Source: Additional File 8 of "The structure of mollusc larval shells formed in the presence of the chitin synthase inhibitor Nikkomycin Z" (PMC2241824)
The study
The authors rear larvae of the marine mussel Mytilus galloprovincialis with or without NikkomycinZ, a drug that competitively inhibits chitin synthase, and examine the larval shells by live video microscopy, polarized light microscopy and scanning electron microscopy.

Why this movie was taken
It belongs to a series of clips of larvae at successive ages, used as the reference for normal behaviour and shell development without the drug. It shows living, freely moving larvae 12 days after fertilization (day of fertilization = day 0), kept in artificial seawater at 18°C and fed phytoplankton. Single panel, transmitted light, colour video camera on an inverted microscope, 20× objective (the clips of younger larvae used 32×, so apparent sizes are not directly comparable). No fluorescent marker is used; colours are not a reporter. No clock or scale bar is visible; frame interval and playback speed are not stated. Whether these larvae came from the 10 l culture or a small control well is not stated.

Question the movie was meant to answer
How do untreated 12-day larvae behave, and what are the size and shape of their shells at this age?

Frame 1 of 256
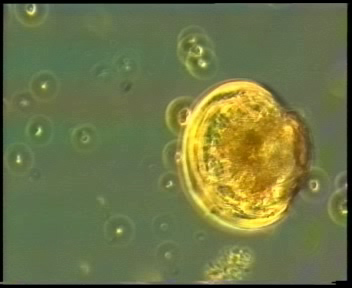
This is a mussel veliger, a swimming, feeding larva enclosed by two calcified valves joined at a dorsal hinge. When the valves gape, the larva normally pushes out its velum, a ciliated lobe that both swims and sweeps algae to the mouth; retractor muscles pull it back in and adductors shut the shell. The mantle edge enlarges each valve by adding aragonite and organic matrix at the free margin. Chitin is part of that matrix, so the study asks what happens when chitin synthase is blocked. This untreated larva shows the normal 12-day condition.

Here the larva lies nearly side-on, probably with the velum withdrawn, since no ciliated lobe projects past the rounded margin. That margin is smooth, unbroken and bordered by concentric bands, consistent with orderly shell growth, although overlapping valve and mantle edges could add to the banding. The flatter opposite side is probably the hinge; the bulge there could be an early umbo or the second valve seen at a tilt. Soft tissue fills most of the shell, and its dense brown centre is probably stomach and digestive gland holding algal pigment. The small round cells around it are probably the phytoplankton food. One frame cannot show whether it is swimming or feeding.

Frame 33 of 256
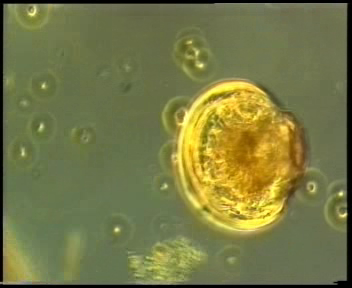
The resting larva stays put, neither swimming nor visibly feeding: its velum remains inside the shell, and it moves only very slightly, much as some neighbouring algae do. The water around it does become active late in the interval. A loose clump, probably aggregated algae or detritus, jostles off one end of the shell, then shifts toward the ventral side and into fuller view fast enough to streak, and slows again while still near the larva. Most single algae barely move, probably because they lie on the bottom in slower water. Large, blurred brown bodies come in at the edges of the field at about the same time; they are probably other larvae swimming above the focal plane, whose ciliary currents could have carried the clump. A current from this larva's own hidden cilia cannot be excluded.

At the free margin, two edges become slightly more distinct, and the soft tissue next to them shifts. This could be the adductors relaxing into a narrow gape, but a small roll or focus change would look similar. It is too quick to be shell growth.

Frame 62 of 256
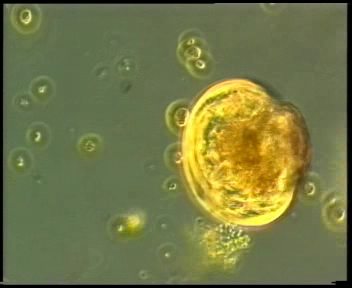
The larva remains withdrawn, with no velum or cilia visible beyond the shell. It is neither swimming nor visibly feeding while its neighbours are active. As large blurred bodies, probably other swimming larvae, pass overhead again, this larva pivots by about 8° where it lies and then holds its new pose. The two edges along its free margin draw closer together while the hinge-side bulge changes outline. Because both sides change at once, a passive turn with a small roll in those larvae's wake is the likeliest cause. The adductors could also have narrowed a slight gape, and a focus shift, which turns the algae into rings, makes the edges harder to compare.

The clump swings back, lurches during the same disturbance and ends close against the shell. An out-of-focus particle, perhaps an alga above the bottom, also jumps toward the larva at that time, then drifts. Such bursts fit passing wakes better than a steady feeding current.

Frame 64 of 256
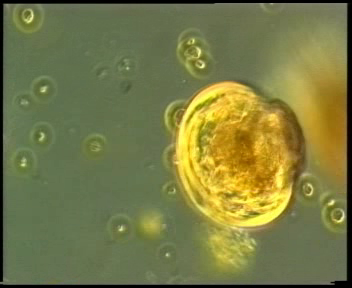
The resting larva is pushed passively again, this time by a swimmer whose arrival can be followed. As a large blurred brown body, almost certainly another veliger above the focal plane, comes in beside the hinge, the whole shell slides a short way toward its own free margin, covering more of the algae there, and pivots by about 6°. The margin's edges and the notch beside the hinge change aspect together, which suggests a slight roll as well and makes adductor action less likely as the main cause. No velum emerges.

Algae beyond the free margin, nearly still until now, shift toward the larva while it moves toward them; the out-of-focus particle travels furthest and the clump also shifts. These opposed motions rule out simple image drift. The swimmer's velar cilia are probably drawing in water while its bulk or return flow pushes this larva away. The pale, streaky fringe at its leading side could be its velum, but blur hides any cilia. Direct contact is also possible but not resolved.

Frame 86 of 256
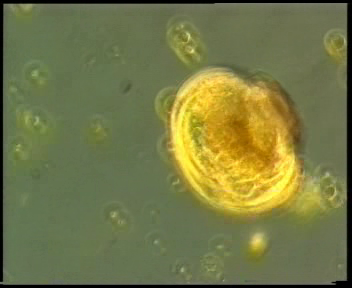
The resting larva still does not swim or feed visibly; it is passively turned by its neighbours' wakes. While the swimmer beside the hinge leaves and another large blurred body, probably a second veliger, passes beyond the free margin, the shell pivots by nearly 20°, most of it in the first few frames, and slides slightly back toward the hinge side, closing the gap to an alga there. The hinge-side notch and pale patch become clearer as it turns, so a small roll probably accompanies the pivot. The larva then holds nearly still, with no velum emerging.

The wake affects suspended material much more. The clump and the out-of-focus particle sweep past the ventral side toward the larva's other end, then swing partway back, while most single algae barely move. This supports transient flow above a slower bottom layer. The clump is evidently not fixed to the shell, though a loose mucus tether is possible.

At the end the larva and bottom algae shift together as focus changes, so this is probably a stage adjustment, not locomotion. The new focal plane shows fine lines parallel to the margin more clearly, probably growth lines or mantle folds, not new shell.

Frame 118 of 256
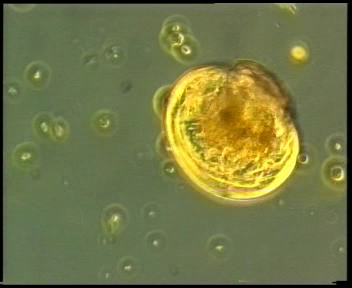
The larva stays withdrawn and keeps being moved by its neighbours, this time into a more informative pose. One veliger crosses beyond the free margin with a dark line along its body, probably the meeting line of its two valves seen edge-on, yet the resting shell barely responds. Later another large body, probably a swimmer led by a pale fringe, travels along the hinge side. As it passes, the shell shifts and pivots by about 10°, and algae at its far end move the same way while other bottom algae hold still. Such local entrainment fits a wake better than stage drift or the larva's own swimming.

The notch moves round with the shell, and the hinge-side bulge looks lower. The bulge could be an early umbo, the rounded beak that grows out over the hinge, seen from a changing angle, or simply a tilted second valve. The brown mass now resolves into a dark spot and granular tissue, probably stomach and digestive gland; sharper focus contributes. The same swimmer's current carries the clump and the out-of-focus particle round to the hinge side and beyond, making my suggested mucus tether unlikely. No velum or feeding is visible.

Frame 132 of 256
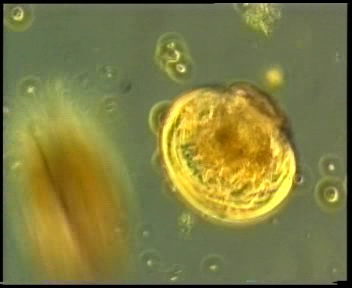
A second veliger now supplies the normal behaviour the resting one has not shown: it swims with the velum fully out. It arrives within a few frames, leading with a pale fringe fine enough to resolve into hair-like strands, almost certainly the beating velar cilia. The dark line behind it is probably the junction between its valves, seen edge-on. This supports my tentative reading of the earlier swimmer's pale fringe as a velum.

Ciliary beating evidently moves water near the bottom too. Two algae in its path smear; one reappears farther ahead, and a loose clump beside its route is swept toward the resting larva's ventral margin. Deflection by the advancing body and the ciliary current both could contribute.

The resting larva itself stays withdrawn. It and the bottom algae on all sides shift together by nearly the same amount, so this is most likely a stage movement, not a push from the wake or locomotion. Shell outline and gut keep almost the same aspect.

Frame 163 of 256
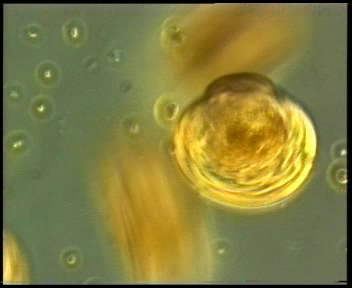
The larva's neighbours swim with the velum fully extended, and their traffic now turns the resting larva itself. One veliger comes in with a crown of individually resolved cilia, spins through an end-on view and continues along this larva's free margin pointing a different way. This fits the tight turns expected when velar cilia provide the thrust. By the end two swimmers flank it at once. Another larva stays near focus at the field's edge, without visible cilia, so it is probably also resting.

The resting shell pivots by nearly 20° around that close pass, then turns further as the swimmers gather. It uncovers an alga on one side and nears a pair on the other, beyond the shared stage shift. With no velum showing, wake or contact is likelier than its own effort.

The hinge side now shows a symmetrical dome between two shoulders while edges spread along the free margin. This is probably an early umbo, made more prominent by the new tilt: untreated 8-day larvae keep a straight hinge even when tilted, and in a related mussel reared at 18°C, D-shaped larvae of day 4 have become umbo larvae by day 15 [PMC9957406]. A slight gape remains possible.

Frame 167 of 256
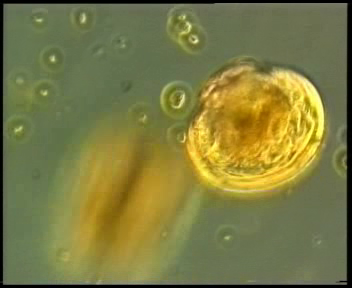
A swimming veliger sweeps round the resting larva and turns it sharply. The neighbour travels from the hinge side along one end of the shell toward the free-margin side, with a dark line, probably its valve junction, seen along its body, while the other swimmer leaves. As it passes, the resting shell pivots by roughly 30° in about four frames and rolls a little: the hinge-side dome swings round toward the side the swimmer came along, loses one shoulder and looks lower, leaving a single clear notch. The shell also shifts slightly away from the swimmer's path, beyond the larger displacement it shares with the bottom algae, which is probably stage movement. Wake or direct contact could supply the push; no velum emerges to suggest the larva's own swimming.

The dome's change in a few frames shows how strongly viewing angle alters its height, but it travels with the shell, as a real umbo would. Granular soft tissue inside the margin also becomes clearer, but sharper imaging probably contributes, so it gives no firm evidence of mantle movement or feeding.

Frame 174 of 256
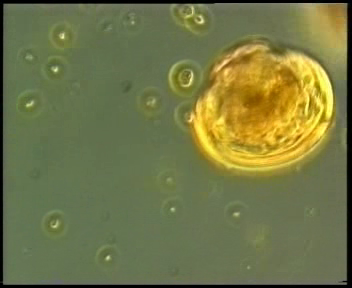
The resting larva stops turning once the swimming veliger leaves, and it keeps the pose it was left in. The neighbour clears the free-margin side within about three frames, while the hinge-side notch, shell bands and dark gut keep almost the same aspect. This supports wake or contact as the cause of the earlier roll. At this small size viscosity dominates, so flow from ciliary beating should die away almost at once and a closed shell would not coast. The larva shows no sign of righting itself, and no velum emerges.

Its upward slide is shared by bottom algae on all sides, and everything streaks together midway, so this is stage movement. One alga beneath the departing swimmer shifts separately, and later a blurred particle drifts toward the free margin faster than the bottom algae, suggesting brief local flow plus slower drift above the bottom. Another large brown body then enters beyond the hinge side, probably a veliger, but whether it is a returning one is unclear.

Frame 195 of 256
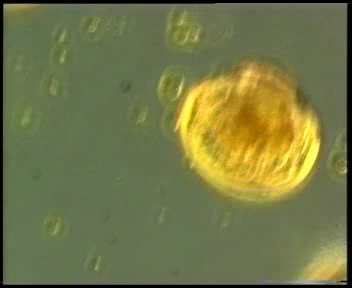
The resting larva is turned once more by a passing veliger, then holds the new pose. The large body, probably another swimmer, comes along one end of the shell from the hinge side and streaks away past the free margin. As it passes, the shell pivots back by nearly 50°, almost undoing its last large turn; the hinge-side dome regains its second shoulder and the shell shifts away from the swimmer, overlapping an alga on the far side. The dome reappears as the shell returns toward its old orientation, which fits a permanent umbo seen from a changing angle and is far too fast for growth.

The larva then stays still while another large body crosses beyond the hinge. So not every pass moves it; distance, height above the bottom or contact probably decides. A blurred particle drifts away from the free margin meanwhile, opposite to the earlier inward drift, which argues against steady feeding by this larva. A swimming alga is also possible.

No velum emerges. The final smear is shared by bottom algae, so it is stage movement, while other bodies, probably veligers, lie at the field's edges.

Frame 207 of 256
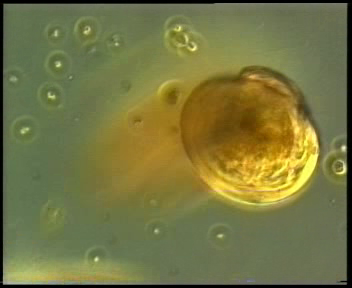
The resting larva keeps its valves in one pose until another veliger swims over it. Once the stage settles, its dome, both shoulders and marginal bands stay constant. A few tiny tags on the free margin do not beat or lengthen, so they are more likely adhering material than an emerging velum.

The swimmer, strongly blurred, comes in from beyond the free margin and within about four frames lies across that side of the resting shell. Both outlines show at once while the covered half darkens, so the two larvae lie at different heights. The darkening is most likely the swimmer's shadow, not a change in gut contents or a muscle contraction. Two algae beside its entry route shift and one blurs, probably lifted by the ciliary current, while more distant algae barely move.

The shell has shifted at most slightly away and has not clearly turned so far, but the swimmer is still only part of the way across, so its effect cannot yet be judged. Another large body, probably a veliger, appears at the field's edge.

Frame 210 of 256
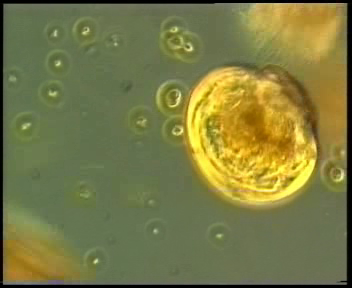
The swimming veliger turns the resting larva as it crosses overhead from the free-margin side and leaves past the hinge: the shell pivots by about 20°, the notch moves round, the dome looks lower and the marginal bands spread along the free side. The turn comes late in the crossing. Two sets of algae near the shell shift in different directions while distant bottom algae stay put, which fits local flow rather than stage movement, although contact could also push the shell.

The covered tissue brightens as the swimmer leaves, confirming that it was only in shadow. Fine strands now show inside the shell near the notch; they could be retractor fibres or folds of withdrawn velum, but the new tilt may simply expose them.

Another veliger, probably separate, arrives beyond the hinge with its velar cilia extended toward the resting shell. A blurred particle drifts steadily toward the resting larva, probably in the swimmers' currents; no velum emerges from that larva to suggest feeding.

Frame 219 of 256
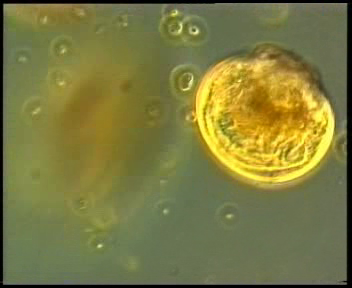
The passing veliger turns at close range and turns the resting larva again. Its fringe of velar cilia first reaches the hinge-side notch, yet the closed shell barely moves. The shell responds as the swimmer swings away and travels past: it pivots back by about 20°, its hinge-side dome rises, the opposite shoulder sharpens and the far side creeps over an alga. Most of this precedes the later slide shared with the bottom algae, which is stage movement. Ciliary flow probably supplies the push, though brief contact cannot be excluded.

Suspended particles beyond the free margin run away from the hinge-side traffic, and one nearby alga drifts the same way, while most bottom algae move only with the stage. A second, much more blurred body, probably a veliger higher in the water, appears there and may add to this flow.

Wavy folds now stand out inside the resting shell near its free margin. They could be mantle or withdrawn velum, but tilt and focus could have exposed them. No velum protrudes, so active feeding is still not evident.

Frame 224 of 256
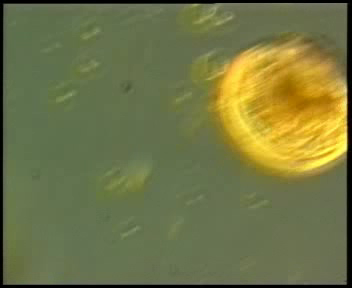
The resting larva holds its pose while the high-swimming veliger leaves, so not every nearby swimmer turns it. The swimmer, too far above focus to show cilia, passes the larva's end, heads away in the ventral direction and is almost out of view within about four frames; the fragment of another body beyond the hinge side disappears at once. The hinge-side dome, shoulders, gut and marginal bands keep nearly the same aspect.

Suspended particles between the two larvae now drift toward the hinge side, against the departing swimmer's course and opposite to their earlier drift. Velar cilia drive water backward to propel the body forward, so this could be its wake or return flow. Bottom algae show no such drift.

The folds inside the free margin hold their arrangement until motion blurs them, so they give no sign of velar extension or contraction. The late rush is shared by shell and bottom algae, which means stage movement, not swimming.

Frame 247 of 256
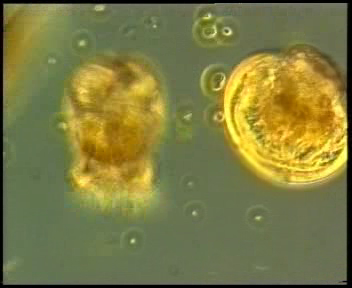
A neighbouring veliger swims in, withdraws its velum, rests and pushes it out again, showing the whole sequence the resting larva has withheld. It arrives from beyond the hinge side behind a pale ciliary fringe as another blurred swimmer approaches head-on. Where they meet, it stops, comes into focus and shows flared valve margins without a fringe, so it almost certainly retracted its velum within about three frames. Contact may have triggered this, but touching is not resolved. In other bivalve veligers, striated retractors anchored near the hinge pull the velum in [PMC4668623]. For a few frames only a narrow tuft projects, tapering to a strand that seems strung with small algae, perhaps bunched cilia and mucus. It then widens into a broad lobe fringed with cilia, and the strand is lost from view without any visible ingestion. The larva shifts and tilts only slightly, so effective thrust has probably not built up.

Seen edge-on, its two valves form rounded domes either side of a hinge notch, as paired early umbones would.

The resting larva stays withdrawn. As the second swimmer slides past and shadows its free side, the shell turns about 9° one way and 15° back; wake or contact probably turned it.

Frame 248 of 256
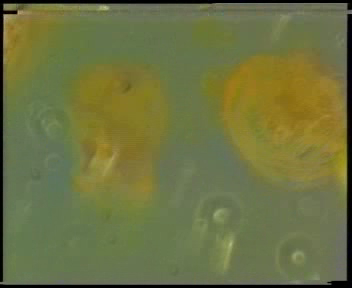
This single step gives no readable change in larval behaviour. Both larvae seem to fade at once, but the pale shapes keep the outlines they had one frame earlier, including the neighbour's extended velar lobe and the resting larva's marginal bands. They are most likely image remnants left by a cut or a very fast stage move, so the fading cannot mean shell dissolution, loss of gut pigment or velar retraction.

The algae support this reading: several bright cells and short, similarly slanted streaks now appear where none were seen, some across the neighbour's body, while the former cluster beside the resting larva is gone. No ciliary current would replace bottom algae across the whole field in one frame. Whether the neighbour's newly extended velum went on to produce swimming thrust is therefore unresolved, and any larva that appears next should not be assumed to be the same resting individual.

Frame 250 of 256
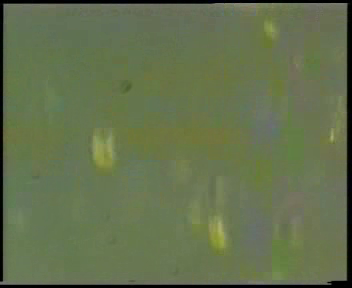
No larva is left to follow: the faded outlines of the resting veliger and of the neighbour with its velum out are gone within one frame, leaving only algae and open water. This supports the earlier reading that they were image remnants, and a whole body vanishing that fast cannot be velar retraction, shell loss or ordinary swimming. The scene was cut, or the stage moved very fast, so the neighbour's swimming stays unresolved.

The algae come briefly into focus as rounded bodies with granular contents, probably pigmented chloroplasts and storage granules. The larger ones are roughly a fifth as wide as the resting larva's shell, if magnification is unchanged. They may therefore be small clumps or cells too large for easy ingestion, since bivalve veligers generally eat particles of a few micrometres.

They then streak together in nearly the same direction while a dark speck, probably on the optics, stays fixed. That indicates stage movement, not ciliary flow or algal swimming.

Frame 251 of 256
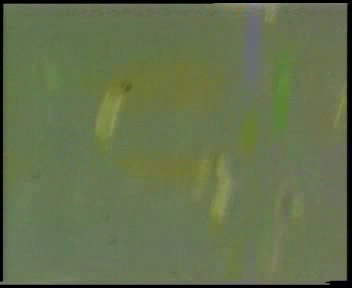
The system shows no new larval behaviour: no veliger is in view, and the algae are only being carried along passively. The two brightest algae, and the fainter ones near the field's edge, all shift the same way and draw out into longer, similarly slanted streaks, while the dark speck that is probably on the optics stays in place. Stage movement explains this better than biology. A ciliary current would vary with distance from the swimming larva and with height above the bottom, and swimming algae would head in different directions.

The faint brownish patches between the algae have no valve margin, gut or cilia, so they are probably compression residue rather than a larva arriving above focus. The operator is probably still searching for another larva, and the outcome of the neighbour's velar extension remains unknown.

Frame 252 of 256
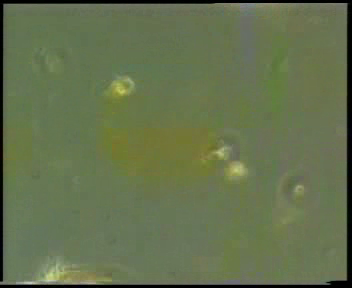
A veliger comes back into view at the field's edge, probably with at least part of its velum extended. A tuft of fine, bright, radiating strands, most likely velar cilia, stands beside a low brownish dome with parallel edges, probably the shell margin with tissue beneath it. Only this sliver is visible, so a gape between the valves, ciliary beating and shell size cannot be judged. The larva may have swum in or been brought in by the stage. After the earlier scene break, it cannot be identified as the neighbour that extended its velum.

The algae return from streaks to compact bodies near the same ends of their tracks, so the shared stage movement has slowed or paused. This again argues against algal swimming. The dark hollow in the brightest alga coincides with the fixed speck on the optics, so it is not an internal structure. The rings around other algae are probably defocus.

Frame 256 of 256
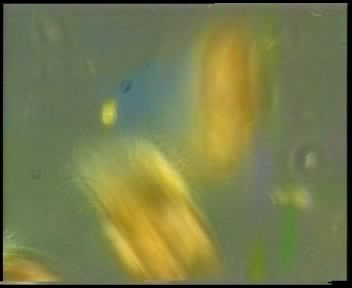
Two veligers swim in from opposite sides, and one shows the normal active state clearly: velum fully everted and leading, fringed with cilia on both flanks, while the long dark lines behind it are probably valve edges and their junction seen nearly edge-on. Within about two frames it advances and swings its axis toward one side, a turn that probably reflects uneven thrust across the velum, although avoidance or flow from the other swimmer could contribute. That second swimmer, farther from focus, also leads with a pale fringe, probably its velum.

Nearby algae now move in different directions: some are displaced along one swimmer's course, others against it, and one of a former pair smears away sideways. Unlike the earlier shared streaking, this fits ciliary currents at different heights. The larva at the edge keeps its tuft of cilia but shifts slightly.

Capture or ingestion of algae is not resolved, and these edge-on views do not give shell outline.

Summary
Mussel veligers alternate between two states. With the velum out, its cilia drive swimming and can gather algae; with it retracted, the shell protects the soft body. Real times are unknown, so frame numbers serve as times.

From frame 1 to 247 one larva rested with no velum showing, its stomach and digestive gland probably forming the brown centre. Active neighbours repeatedly pivoted or shifted it (frames 48–73, 118, 139–168, 174–183, 207–219, 234–241), in single turns of about 6° to nearly 50° and over a total range of roughly 110°. Ciliary flow is the likely cause, although contact was never excluded. It nearly stopped turning once a swimmer left (168–174), as expected where viscosity dominates, and some passes barely moved it (183–190, 219–224). Suspended particles were carried more readily than most bottom algae.

Swimmers led with the ciliated velum (132, 163). At 231–236 a neighbour swam in velum-first, met another swimmer and almost certainly retracted its velum; by 243–247 it was pushing the velum out again. The scene broke at 248–250; at 256 two larvae of unknown identity swam in, one clearly with its velum out. No food capture was resolved.

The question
The movie answers the question partly. Behaviour is fairly clear: untreated 12-day larvae can swim velum-first and turn tightly (frames 132, 144–163, 256), withdraw and re-extend the velum (231–247), or stay withdrawn for a long stretch (1–247). The share of larvae in each state, swimming speed and feeding are not shown.

Shape is clear mainly for one larva. Frames 1, 118, 163 and 190 show a rounded shell with a smooth, unbroken, banded free margin and a dome over the hinge, probably an early umbo. Untreated 8-day larvae in the companion clip keep a straight hinge even when tilted, and the authors' caption for a drug-treated 12-day clip points to this movie when it says umbo formation was prevented. A neighbour seen edge-on has two rounded valves either side of a hinge notch. Absolute size cannot be measured without a scale. If nominal objective power is the only magnification difference, this shell is about 1.4 times as long as those of two measured 8-day larvae. No treated larvae appear here for comparison.

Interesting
1. One larva stayed withdrawn despite repeated disturbance by active siblings, whereas a neighbour withdrew for only a few frames after meeting another swimmer. The long rest could be satiation, rest, protection or poor health. The inactivity is clear, its cause unknown. Tracking individuals over hours, fed and starved, with later survival checks would separate these.

2. Swimmers moved a withdrawn neighbour and displaced nearby algae. Ciliary flow may therefore mix food and reorient resting larvae in crowded cultures. I am fairly confident about local flow, less so about contact-free turning. Tracer beads, side-view imaging and different larval densities would test this, with a dead closed larva as a passive control.

3. The hinge-side dome changed height and shoulders as the shell turned (163–168, 174–183, 210, 219), yet it moved round with the shell. It is probably a real umbo whose apparent size depends on viewing angle, which could bias shape scoring in live larvae. How much the tilted second valve adds is unknown. Imaging one larva at known tilts, then examining its cleaned shell by scanning electron microscopy, would settle this.

